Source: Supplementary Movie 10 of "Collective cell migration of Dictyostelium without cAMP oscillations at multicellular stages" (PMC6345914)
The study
The authors use live fluorescence imaging to follow cAMP signalling through the development of the social amoeba Dictyostelium discoideum, from starved single cells to multicellular bodies (slugs), and ask how it relates to collective cell movement.

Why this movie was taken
It is a drug test on whole slugs. Caffeine inhibits adenylyl cyclase, the enzyme that makes cAMP. The cells express Citrine (green), a fluorescent protein used here only to make the slugs visible; it does not report cAMP. The strain is not named for this movie, but is probably wild-type Ax2. Slugs formed on a cellulose filter, which was then turned upside down over a spacer filled with liquid paraffin; agar without (left, Control) or with 4 mM caffeine (right, Caffeine) was laid on the filter. Caffeine dishes stood for 5 min before filming. Each frame is a maximum projection of confocal planes, 30 s apart, for 30 min (printed clock, min:s). Scale bar 500 µm.

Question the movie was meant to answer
Does caffeine affect the movement or the shape of slugs, compared with untreated slugs, over 30 min?

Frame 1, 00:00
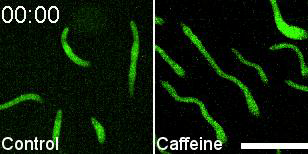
Each glowing body is a Dictyostelium slug, a migrating collective of many once-solitary amoebae that crawl together inside a secreted slime sheath. In slugs generally, prestalk cells occupy the front, including the tip that guides the body, and prespore cells fill most of the rest; forward motion comes from the summed traction of individual cells. In aggregation, cells relay cAMP, each making and releasing it when stimulated, and chemotax toward the waves. Whether slugs still need such signalling to move is the question here. Caffeine blocks cAMP synthesis by adenylyl cyclase, so a slug driven by ongoing relay should slow, stall or lose its form.

At this moment both groups are intact, elongated slugs, filled along their length by Citrine, which marks the cells but says nothing about cAMP. Control bodies are straight or gently arced; several caffeine slugs are longer and sinuous, with one end broader. That is not yet a drug effect: the caffeine slugs have already had at least 5 min of exposure, no pre-drug frame exists, and slug size varies naturally. What is clear is that this exposure has not broken the slugs apart. A single frame cannot show which end leads or whether any slug is moving.

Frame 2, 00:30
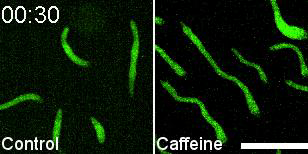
Neither group of slugs has clearly advanced or changed shape in these 30 seconds. The untreated slugs keep their arcs and lengths, the caffeine slugs keep their bends and broader ends, and any shift at the tips is too small to trust.

This stillness does not mean that the slugs have stopped. In other work, slugs crawled at roughly 6 to 10 µm per minute on average (PMC12088058), so half a minute would carry a body only about 3 to 5 µm, less than one cell diameter and a tiny fraction of the 500 µm scale bar. Cells inside could be crawling steadily without visibly moving the whole slug, and uniform Citrine cannot reveal that internal flow.

The untreated slugs look as static as the treated ones, so this interval gives no evidence that caffeine slows movement. The treated bodies also remain intact, without sudden rounding or fragmentation. Front and rear still cannot be assigned from movement.

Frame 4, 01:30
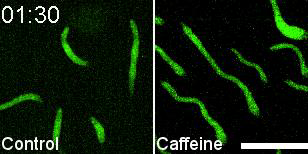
The untreated slugs are already beginning to creep, each along its own axis, while the caffeine-treated slugs stay almost in place over this minute. The curved control slug and the long straight one each draw in their lower ends by roughly 10 µm, and a rod-shaped control slug below them carries its upper end forward by about as much. This makes those lower ends the likely rears. In all three the cells therefore probably move toward the upper end, although one minute is a short test.

That pace is within the range I gave for slugs. The two upper slugs show it first as rear withdrawal, because their fronts have advanced only a few micrometres. Rear cells may be packing forward before the front gains.

The treated slugs have now had at least 6.5 min of drug. Their ends shift by no more than about 5 µm, and their bends and broader ends persist. Movement may thus already be weaker in caffeine, but the interval is too brief to say so. Cell-cell adhesion and the slime sheath probably hold the form in the short term, so intact shape alone does not show that cAMP signalling is dispensable.

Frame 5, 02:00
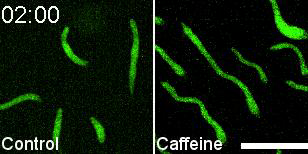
The untreated slugs continue the slow creep that began in the previous minute, but half a minute adds only a few micrometres. The curved control slug's lower end draws in by a further 2 to 5 µm, in the same direction as before, which strengthens the case that this end is the rear. The visible end of the arched slug, beside the field's edge, also draws in slightly. Such small steps are expected of a body that moves by the summed traction of its cells at well under 10 µm per minute, and any one of them alone would be too small to trust.

The caffeine-treated slugs show no comparable step. Their ends shift by about a micrometre or two, which is within uncertainty, and the narrow end of the longest slug has stayed in place. They have now had at least 7 min of caffeine without visible rounding or break-up. That argues against a rapid collapse of their form, but very slow migration in caffeine remains possible.

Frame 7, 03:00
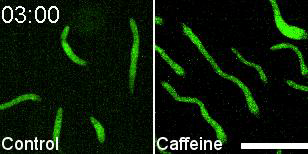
The curved control slug is now crawling along its own arc. Its upper end advances by about 5 µm while its lower end draws in by 4 to 7 µm, so the whole body shifts rather than shortens, with the upper end as the front. The long straight control slug edges its upper end forward by 5 to 10 µm. The arched slug near the field's edge withdraws its visible end along its own, different axis, which argues against simple drift of the sample.

The pace, around 5 µm per minute, is at the low end of the range for slugs. Underneath, cells are probably gaining traction throughout the body and carrying the tip forward.

The caffeine-treated slugs keep their form and show no advance I would trust. The longest one instead draws in its broad lower end by about 5 to 10 µm, while its upper end draws in by a little as well. A body that shrinks from both ends is contracting or losing loosely attached cells rather than migrating. One minute is too short to call that inhibition.

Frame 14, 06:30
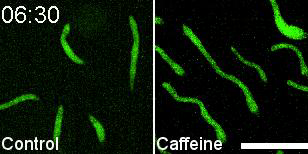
The untreated slugs are now clearly migrating, each along its own axis. The curved slug's upper end advances about 15 µm while its lower end draws in by nearly 20 µm, so that end is the rear. The long straight slug also shifts upward at both ends, and the arched slug withdraws its visible end along its arc. These differing directions rule out simple drift. The pace is roughly 4 to 6 µm per minute. Cells all along each body are probably pulling together, so the front advances as the tail follows.

After at least 11.5 min in caffeine, the treated slugs keep their bends and broad ends. The small sinuous one edges toward its thin end by about 5 µm and draws in its other end by a similar amount. The longest slug has shortened a little instead. Since the start its broad lower end has drawn in by 12 to 25 µm, with no advance at its upper end, which also drew in slightly. The second-longest slug pulls both ends in by only about 5 µm. The treated slugs are therefore slower than the controls, but not arrested, and cAMP itself is not measured here.

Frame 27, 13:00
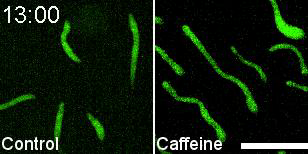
The untreated slugs keep migrating as coherent bodies, while most caffeine-treated slugs have nearly stalled, so the two groups now behave differently. The curved control slug carries its front about 20 µm forward and draws in its rear by about 30 µm, close to 4 µm per minute. Other control slugs also shift along their own axes, so their cells are still producing coordinated traction.

After at least 18 min in caffeine, the two longest slugs stay along nearly the same bends, and their upper ends have rounded into small knobs. The small sinuous slug and the one at the edge of the group are also changing: each now has a bead of cells at its upper end, with a thinner, dimmer neck behind it. Cells at these ends have probably lost some of their common forward polarity, letting cohesion round them up, as expected if reduced cAMP synthesis weakens guidance. Caffeine's other proposed effects, on calcium and TOR signalling (PMC3488011), could do the same.

The block is incomplete: the arched treated slug extends one end by roughly 15 µm and draws in the other slightly. The small sinuous slug's thin end still creeps forward by about 5 µm, more slowly than before.

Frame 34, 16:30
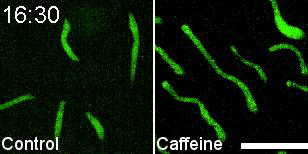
The untreated slugs keep crawling slowly while the caffeine-treated slugs hold almost still, so the difference seen at 13:00 persists. The curved control slug's front gains about 10 µm as its rear draws in by roughly 10 to 15 µm, still about 3 µm per minute. The short control slug pushes its narrow end forward by 11 to 15 µm, which makes that end its likely front. Their cells still pull in a common direction. The two upper slugs have thickened behind their tapered tips since the start, probably because cells arriving from the rear pack in faster than the front moves away.

After at least 21.5 min in caffeine, the longest slugs keep nearly the same bends and end positions, and the arched one gains only another 5 to 10 µm. The slug at the edge of the group now has a rounder knob at its end, with a neck that has halved in width behind it, and the small sinuous slug's neck thins as well. Cells there are probably gathering by cohesion as their shared polarity weakens, but cells crowding into a stalled tip would look the same. No slug breaks up, so adhesion and probably the sheath still hold the bodies together.

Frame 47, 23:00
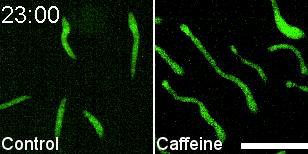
The untreated slugs are still migrating, while most caffeine-treated slugs hold their positions and their necks narrow. The curved control slug gains about 20 µm at its front and draws in its rear by about 30 µm, close to 3 to 4 µm per minute. Its main bend stays almost in place as the body passes through it, so rear cells probably follow the path laid by the front, perhaps guided by the sheath, while the tip now steers into a new, opposite curve. The long straight slug's rear gains on its front. Both of these slugs have shortened since the start and are clearly thicker behind the tip, so cells are probably packing forward.

After at least 28 min in caffeine, the longest slug has moved its upper end only about 10 µm, with no matching withdrawal at the other end. The small sinuous slug now has a very thin neck behind its end, like the slug at the group's edge, and the second-longest slug's neck has narrowed to about half its early width. Cells have probably left these necks, either gathering into the knobs or retreating into the bodies, as coordination weakens. The necks are not shown to have severed.

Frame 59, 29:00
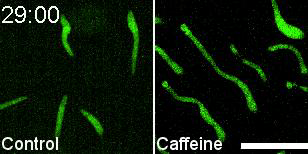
The untreated slugs keep crawling as coherent bodies, while most caffeine-treated slugs stay stalled and two of them now seem to be separating at their necks. The curved control slug gains about 10 µm at its front and draws in its rear by about 20 µm, so it has slowed somewhat while it goes on shortening. The long straight slug's rear gains about 20 to 30 µm against roughly 10 to 15 µm at its front, so rear cells are probably packing forward into a shorter body with a thicker front. The short control slug does the opposite, reaching its narrow front forward by about 10 to 30 µm as its body lengthens.

After at least 34 min in caffeine, the longest slug's knob has not moved. In the small sinuous slug and the one at the group's edge, the thin necks have become nearly empty of Citrine-marked cells while the knobs stay almost in place. The second-longest slug's neck is also down to about a quarter of its early width. Cells have probably pulled out of each neck as coordination failed, though a few strands or empty sheath may still bridge the gap. I called these knobs tips at 13:00, but they could equally be rear clumps left behind. Disrupted cAMP signalling fits the stall, but is not measured here.

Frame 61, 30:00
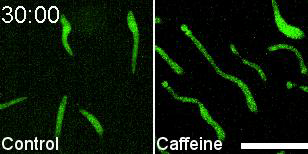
The untreated slugs are still migrating and most caffeine-treated slugs remain stalled, although a minute at 3 to 4 µm per minute adds little visible movement. The short control slug's narrow front reaches about 4 µm further without a matching shift at its rear, and the curved slug's rear draws in by another 5 to 10 µm.

After at least 35 min in caffeine, the longest slugs keep their positions and bends. The second-longest slug's knob is now joined to its body only by a dim, beaded neck, so it is following the small sinuous slug and the one at the group's edge, after a delay. The arched slug's narrow region just behind its lower end is not a new neck, because it was narrow at the start; its signal has dimmed, but it has held its width. Faint Citrine signal still dots the necks of the small sinuous slug and the one at the group's edge, so complete separation, which I suggested at 29:00, is not established.

Over the movie, caffeine slowed most slugs and made their outlines uneven. Failing cAMP-guided coordination is a plausible cause, but neither cAMP nor recovery after washout was tested here.

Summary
A Dictyostelium slug moves because cells along its length pull in a shared direction inside a slime sheath. The untreated slugs did this throughout. Small shifts began within the first two minutes and movement was clear by 06:30. Over 30 min their leading ends advanced roughly 75 to 115 µm and their trailing ends withdrew roughly 60 to 180 µm, at about 3 to 6 µm per minute. That is slow beside averages of 6 to 10 µm per minute in other work (PMC12088058). In the curved slug's kymograph, the trailing body narrows gradually and leaves the sampled line at about 22 to 24 min, so its rear withdrew progressively and tapered.

Most caffeine-treated slugs shifted their ends by less than about 35 µm, much of it as early withdrawal of the broad lower ends. Their upper ends became knobs by 13:00, necks were thin by 23:00, and two necks were almost empty of cells by 29:00 to 30:00, with a third thinning in the same way. The small sinuous slug's thin end and the arched slug's left end still crept forward by about 20 to 30 µm. No slug collapsed, so adhesion, and probably the sheath, still held the bodies. Weakened coordination between cells probably explains the stall and necking, but Citrine reports neither cAMP nor cell polarity.

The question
Yes, in this movie caffeine-treated slugs moved much less than untreated ones and developed knobs and thin necks that the controls lacked. The 00:00, 13:00, 23:00 and 30:00 frames show this best. 06:30 shows the controls already moving.

The answer is clear for these fields but partial as evidence for a drug effect. Each condition has one field with few slugs, the treated slugs differed in size and shape at the start, and no pre-drug or washout frames exist. Local conditions under the filter could also differ. In other work caffeine lowered cAMP and impaired cell movement in slugs (PMC3488011), and it stopped cAMP oscillations at once in mounds (PMC6478855). The cause still stays open, because caffeine has other proposed targets, including calcium and TOR signalling. A stall would not show that slugs need cAMP waves either: reports differ on whether waves persist in slugs (PMC6478855, PMC9300675), and in this study's Supplementary Movie 8, cells lacking adenylyl cyclase A, given cAMP pulses beforehand, still form a slug that crawls.

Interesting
First, the long straight control slug's front slowed from about 5 to below 2 µm per minute after 06:30, while its rear kept withdrawing faster. The body shortened from about 600 to 480 µm and its front thickened from about 45 to 75 µm. The curved slug shortened and thickened too, but the short one lengthened. Cells may be packing forward before culmination, or the tip may be lifting out of the plane. I am fairly sure of the shortening, not its cause. Confocal side views and tracking of sparsely labelled cells would test this.

Second, the small caffeine slug's knob edged away from a nearly still body, and the upper ends of the other treated slugs held or advanced while their broad lower ends drew in. The upper ends may be fronts that keep some polarity but have lost their followers, though a detached rear group is possible. My confidence is low to moderate. Prestalk and prespore reporters would identify them, and washout would test recovery.

Third, the curved control slug flowed through a nearly fixed bend while its front steered the other way. Rear cells may follow the front's path, guided by sheath or neighbours; tail-following contact guidance occurs in Dictyostelium cells without chemotaxis (PMC7213982). The movement is clear, the guidance a guess. Sheath labelling or local sheath disruption could separate these.

